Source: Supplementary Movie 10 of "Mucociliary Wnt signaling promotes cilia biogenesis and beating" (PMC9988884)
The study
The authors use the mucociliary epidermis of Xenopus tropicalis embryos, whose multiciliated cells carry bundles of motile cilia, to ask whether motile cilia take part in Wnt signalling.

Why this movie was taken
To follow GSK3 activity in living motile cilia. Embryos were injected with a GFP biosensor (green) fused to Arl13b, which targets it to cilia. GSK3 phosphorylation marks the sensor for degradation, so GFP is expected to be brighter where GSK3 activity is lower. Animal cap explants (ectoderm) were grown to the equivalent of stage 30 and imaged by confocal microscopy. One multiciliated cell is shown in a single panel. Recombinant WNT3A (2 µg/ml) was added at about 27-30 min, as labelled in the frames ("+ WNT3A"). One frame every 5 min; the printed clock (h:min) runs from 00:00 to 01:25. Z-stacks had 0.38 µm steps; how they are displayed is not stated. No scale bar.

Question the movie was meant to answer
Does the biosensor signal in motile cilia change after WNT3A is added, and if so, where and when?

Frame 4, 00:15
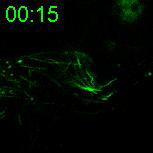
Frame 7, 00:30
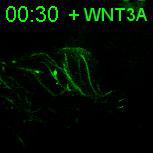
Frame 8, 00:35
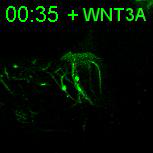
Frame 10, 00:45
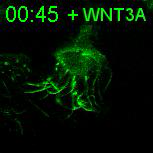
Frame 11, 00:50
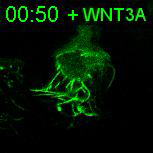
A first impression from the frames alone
Compact sensor-rich swellings appear on cilia within minutes of WNT3A addition and multiply before any general brightening. Frames: one round bright swelling sits on a cilium at 00:30. At 00:35 it is joined by two bright spots on the central bundle, and by 00:40 there are several compact spots, while the shafts between them stay dim. Established: cilia make little or no protein, so such focal gain is more easily delivery, redistribution or membrane folding than local sparing from degradation. Inference: these could be membrane bulges, nascent ectosomes, stalled cargo or coiled tips. Wnt could cause them, but so could the flow, osmotic or light stress of adding medium. A smaller compact spot at a shaft's lower end already at 00:25, before the label, weakens a pure Wnt cause.

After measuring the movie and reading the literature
Bright beads on cilia after adding Wnt
In one frog skin cell, a few bright beads appear on the cilia within minutes of adding a Wnt protein and before the whole bundle brightens; the authors already report and mark them, and the images cannot tell a Wnt response from membrane swelling, sensor clumping or overlapping cilia.

The tests that would decide this could not be run. No second WNT3A-treated cell, no control movie with the sensor, no marker of membrane or axoneme and no z-stack is available. Everything here rests on one cell and one addition.

In that cell the observation holds. A detector for round spots finds none on it in six frames before the label, then one, two and four at 00:30, 00:35 and 00:40. It recovers 55-100% of beads planted in the earlier frames, least in the first. The bead on the left cilium lies on an isolated shaft, is 3.1-3.9 pixels wide against about 2 for shafts, and keeps nearly the same net intensity for three frames. Mean brightness rises strongly only later, partly as the cell's surface comes into view. Some of this is weaker than the first reader wrote. Three of the spots at 00:40 are barely wider than a shaft, and shafts crossing in a summed projection, or a bright end-on cilium, would also pass the detector. Swelling is therefore arguable for the larger beads only.

The paper already reports the puncta, their timing and their increase, and marks them with arrowheads in this cell. The observation is not new. It reads them as local relief from GSK3-driven degradation, but plots mean intensity from three cells per condition and does not count puncta.

The cause is open. Cilia make little protein (established), so a wide bead at full strength three minutes after addition suggests gathered sensor or swollen membrane (inference). My test for signal moving from shafts into beads did not support it. Membrane-RFP images in the same paper show rounded tips and knobs on fixed cilia with no treatment stated, so such shapes may exist without added Wnt, unless fixation made them. The single control cell lacks comparable beads at 00:30 and 00:40, but has spots before addition and a large blob at 01:00. These findings weaken a specific Wnt effect without excluding it.

Swellings are known on primary cilia: they respond to fluid shear (PMC7435257) and to induced PIP2 synthesis (PMC8789910), and were long blamed on osmotic change (PMC4629161). I opened no paper describing them on motile cilia after Wnt; the search was limited.

The useful next step is to count beads, blind, in the raw stacks of all treated and control cells, then repeat with membrane and axoneme markers and a sensor that GSK3 cannot phosphorylate.

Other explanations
1. The authors' reading, local GSK3 inhibition sparing the sensor in puncta, about 0.25. For: timing; later bundle brightening; mean curve from 3 cells per condition; fixed embryos, n = 13, P = 0.0016, normalised to Arl13b-mKate2; punctate K48-ubiquitin and Lrp6/Ccny on axonemes. Against: needs a local gain in 3 min though cilia make little protein (established); the left bead is wider than its shaft and does not grow. None of the supporting data counts live puncta. 
2. Addition, carrier or light stress, about 0.3 as trigger (overlaps with local accumulation). Control buffer stock contains CHAPS, DMSO and EDTA. For: the single control cell shows spots at 00:00-00:10 and one large blob at 01:00, without WNT3A. Against: no comparable beads at 00:30 or 00:40; but stills are 10 min apart, from 1 cell. 
3. Crossed, end-on or coiled cilia, about 0.25 overall (raised after). For: pose changes between frames; summed crossings and end-on spots pass my detector; tips curl in frames 10-11. Against: the left bead lies on an isolated thin shaft in frames 8-9 with shaft on both sides. More likely for the central-bundle beads. 
4. Noise, compression, saturation, about 0.03 for the main beads: 1-2 pixels at >=250 in frames 7-9.

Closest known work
Nearest: PMC9988884 (source, passages and figures opened): same cell, same puncta, same order; differs only in reading them as local GSK3 inhibition. Left as new: nothing in the observation; only the untested alternative reading. 
PMC7435257 (passages read): bulbs on primary cilia, vesicle-like, altered and released by fluid shear; similar shape, no Wnt, not motile cilia. 
PMC8789910 (passages read): live primary cilia swell and shed vesicles in the hours after induced PIP2 synthesis; different trigger and cell. 
PMC4629161 (passages read): freeze-fracture bulbs on primary cilia; says swelling was long blamed on osmotic change. 
PMC4518615 (opened, short abstract): Arl13b-GFP overexpression lengthens cilia and lowers tubulin acetylation; no beads reported. 
PMC11724091 (search abstract only): ciliary ectocytosis enhanced by Hedgehog activation.

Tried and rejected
Redistribution: a first mask gave a falling rest (98,258; 78,249; 77,761; 65,771 in frames 6-9), but masks grew with bead number; with six disks in every frame the shares overlap early frames. Rejected. 
Crossings cannot trigger the detector: true only for maximum projection; summed crossings and bright end-on spots do. Narrowed. 
All spots are swellings: three of the frame-9 spots are near shaft width. Narrowed to the larger beads. 
Top-brightness and opening measures also pick crossings in frames 1-5. Some Gaussian fits failed or hit bounds and were dropped. DIC movies could not show beads. Osmotic paddle-cilia search found nothing relevant.

